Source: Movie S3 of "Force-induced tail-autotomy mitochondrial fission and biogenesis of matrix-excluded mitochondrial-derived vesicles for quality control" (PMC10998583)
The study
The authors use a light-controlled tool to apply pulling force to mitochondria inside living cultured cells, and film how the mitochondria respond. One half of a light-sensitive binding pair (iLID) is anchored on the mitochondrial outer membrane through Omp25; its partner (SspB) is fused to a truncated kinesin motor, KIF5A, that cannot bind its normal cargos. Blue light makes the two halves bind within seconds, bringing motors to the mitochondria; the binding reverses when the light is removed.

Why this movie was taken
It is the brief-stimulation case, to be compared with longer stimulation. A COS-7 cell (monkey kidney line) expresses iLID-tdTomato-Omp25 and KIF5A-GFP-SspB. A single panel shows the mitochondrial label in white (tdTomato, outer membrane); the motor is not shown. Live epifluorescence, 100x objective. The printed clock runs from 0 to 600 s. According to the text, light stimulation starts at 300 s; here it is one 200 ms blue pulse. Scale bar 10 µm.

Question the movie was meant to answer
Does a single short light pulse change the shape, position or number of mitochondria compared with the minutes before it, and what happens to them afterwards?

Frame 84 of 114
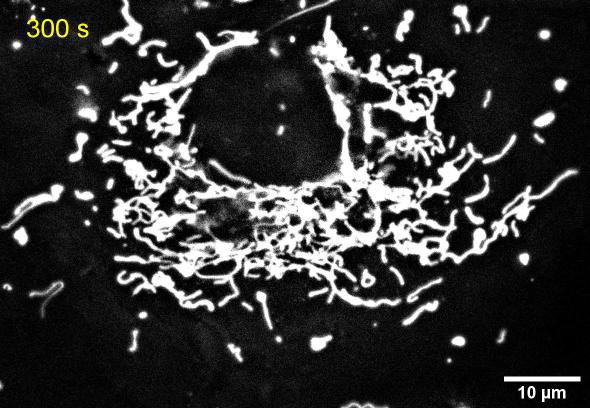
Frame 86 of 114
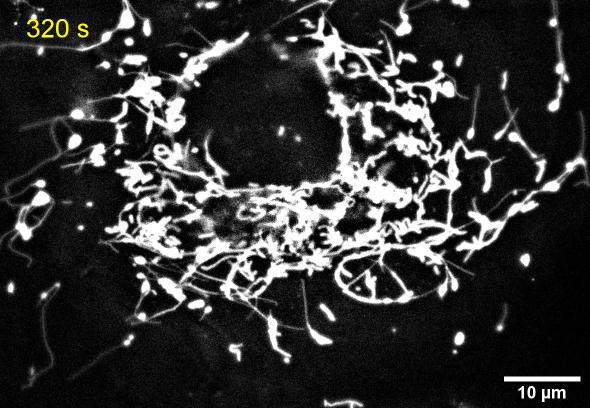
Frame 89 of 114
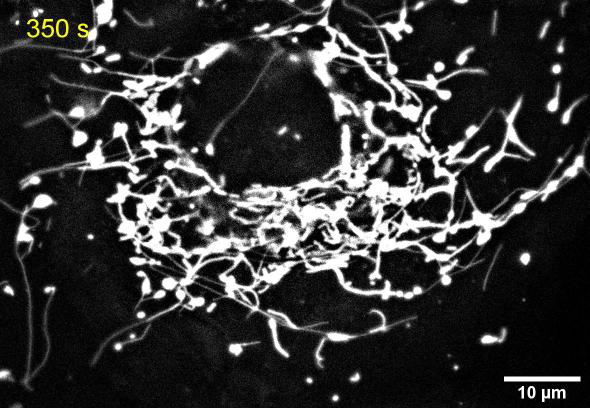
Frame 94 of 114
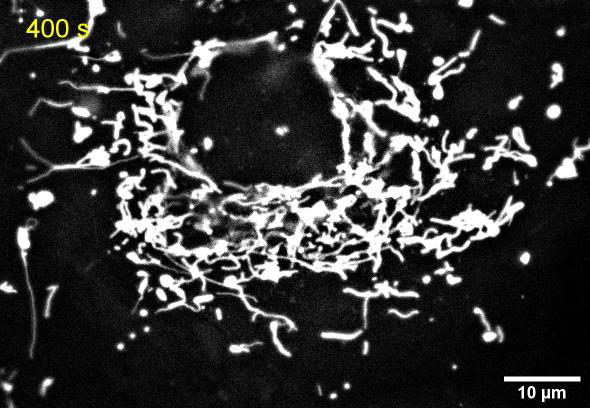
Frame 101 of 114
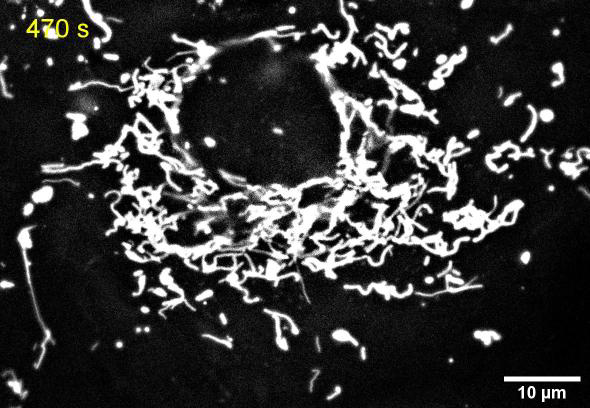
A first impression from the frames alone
Pulled rods do not thin evenly: they round up into compact bodies that feed very thin tails. Seen: rods and short tubules at 300 s become teardrop or spherical bodies with faint threads by 320-350 s. Inference: a rod stretched along its length might be expected to thin and lengthen evenly. Rounding plus a narrow tube is the shape of a fluid membrane container pulled at a small patch while its area and volume are roughly conserved. If so, force splits one mitochondrion into a voluminous part and a membrane-rich, probably content-poor part within about 20 s. A later break at the neck would give two unequal daughters. The label marks only the outer membrane, so the tails may lack inner membrane, matrix or DNA.

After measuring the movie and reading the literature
Some pulled mitochondria become balls with thin tails
When light-recruited motors pull on mitochondria, long faint tails appear within 10-20 seconds and a little under half of the measurable tailed bodies are round, a shape the source paper already shows and explains.

What was not shown comes first. Whether a pulled mitochondrion keeps its volume while losing surface cannot be tested here: the movie is one plane, body pixels are clipped and frames are 10 s apart. The one test that could be run, whether bodies with tails are rounder than bodies without, came out against a special link: at 320-350 s, 41 of 93 tailed detections are round, and 63 of 141 untailed ones.

A mitochondrion is a closed bag of membrane. Motors that grab part of it can draw out a narrow tube, and the bag left behind, with less surface for the same contents, should become rounder. The first reader saw such balls with tails after one light pulse, and they are there. Frame 84 repeats frame 57, so the change begins by 310 s. Faint tails rise from 19-121 pixels before the pulse to 1698 at 340 s, and mostly vanish by 500-600 s. Balls and teardrops still joined to threads are plain by eye on both flanks.

As a rule, 'pulled rods round up' is too wide. Fewer than half of tailed detections are round, against 58 of 215 untailed ones before the pulse; other rods stay rod-like or branch. Teardrops escape this measure, and bodies are counted in more than one frame. Bodies did not measurably thicken.

In other movies the tails repeat in both light-stimulated cells and are concentrated in the lit half of Movie S2. The rounding repeats in S2's lit half, where 40 of 92 tailed detections are round, but not in Movie S4, where 131 of 304 under light compares with 172 of 406 bodies before. Fission into short pieces probably explains part of the rise, and pearling or swelling may add to it.

The paper already holds the finding. Its Results describe a thin tubule tethered to a round body that becomes 'increasingly spherical due to volume conservation under a decreasing surface area'. All seven figures were opened: Figs 1-5 draw or show the shape, and Fig. 3E is this movie. Figs 6, 7 and S8 test tail content: some tails lack matrix or mtDNA, but 81% of spontaneous tubulations carry both membranes, and 33 of 132 light-induced detached tubules hold mtDNA. So the content-poor tail is a subset. The nearest outside paper opened, PMC7478960, describes natural kinesin-driven mitochondrial tubules carrying mtDNA.

What remains is a caution: tails are the robust response to light, rounding is partial, and its cause in this movie is untested. The finding is real, ordinary and already in print.

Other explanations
(1) Fission makes short, hence rounder, pieces with or without tails: about 50% likely to contribute to the counts. For: untailed bodies are equally round (63/141), object number rises in the S2 lit half (45 to 83) and S4. Against as sole cause: bodies still joined to tails are round (41/93 detections). (2) Pearling, a tension-driven bead instability along a strand: about 35% likely to contribute; several beads lie on one strand by eye; not separable at 10 s sampling. (3) Swelling or light toxicity: about 10%; S2 has ring-like balls late under repeated light, but this movie had one 200 ms pulse. It would also round untailed bodies, and matrix volume was not measured. (4) Rods turning end-on or leaving focus: about 5% as main cause; it cannot make attached tails, but could add to the round counts. (5) Saturation making bodies look rounder: about 5%; it was present before and after the pulse.

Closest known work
PMC10998583 (source; opened, text and seven figures): same movie, same shape, same area/volume explanation, and the suggested matrix and mtDNA tests done. Left as new: only the counts of round bodies, which narrow the statement and do not add a new phenomenon. PMC7478960 (opened, passages): KIF5B-driven thin mitochondrial tubules that carry nucleoids; natural motors, no rounding analysis in passages read. PMC10215794 (opened, passages): review of membrane extensions pulled by motors, including from spherical peroxisomes. PMC13627768 (opened; my keywords hit only its reference list, abstract seen): review of mitochondrial pearling, relevant to the bead rival. The authors' earlier tool paper (source ref. 12) was not found or opened.

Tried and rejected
Rounding tied to tails: tested and not supported (tailed 41/93, untailed 63/141). Rounding in S4: not found with necks removed (131/304 tailed under light, 172/406 of all bodies before), and only a weak rise in the all-object count (26-36% before, 25-39% under light). Maximum body width: flat at 6.0-7.6 px median, so no thickening of bodies was measured. Median axis ratio did not fall at 310 s (2.1). Volume or label conservation in single objects: not measurable, clipped and threshold-dependent. Unlit half of S2 also gains a little tail signal (48 to as much as 259 px). Bleaching: no support. Frames 58-83 are title card and frame 84 repeats frame 57.

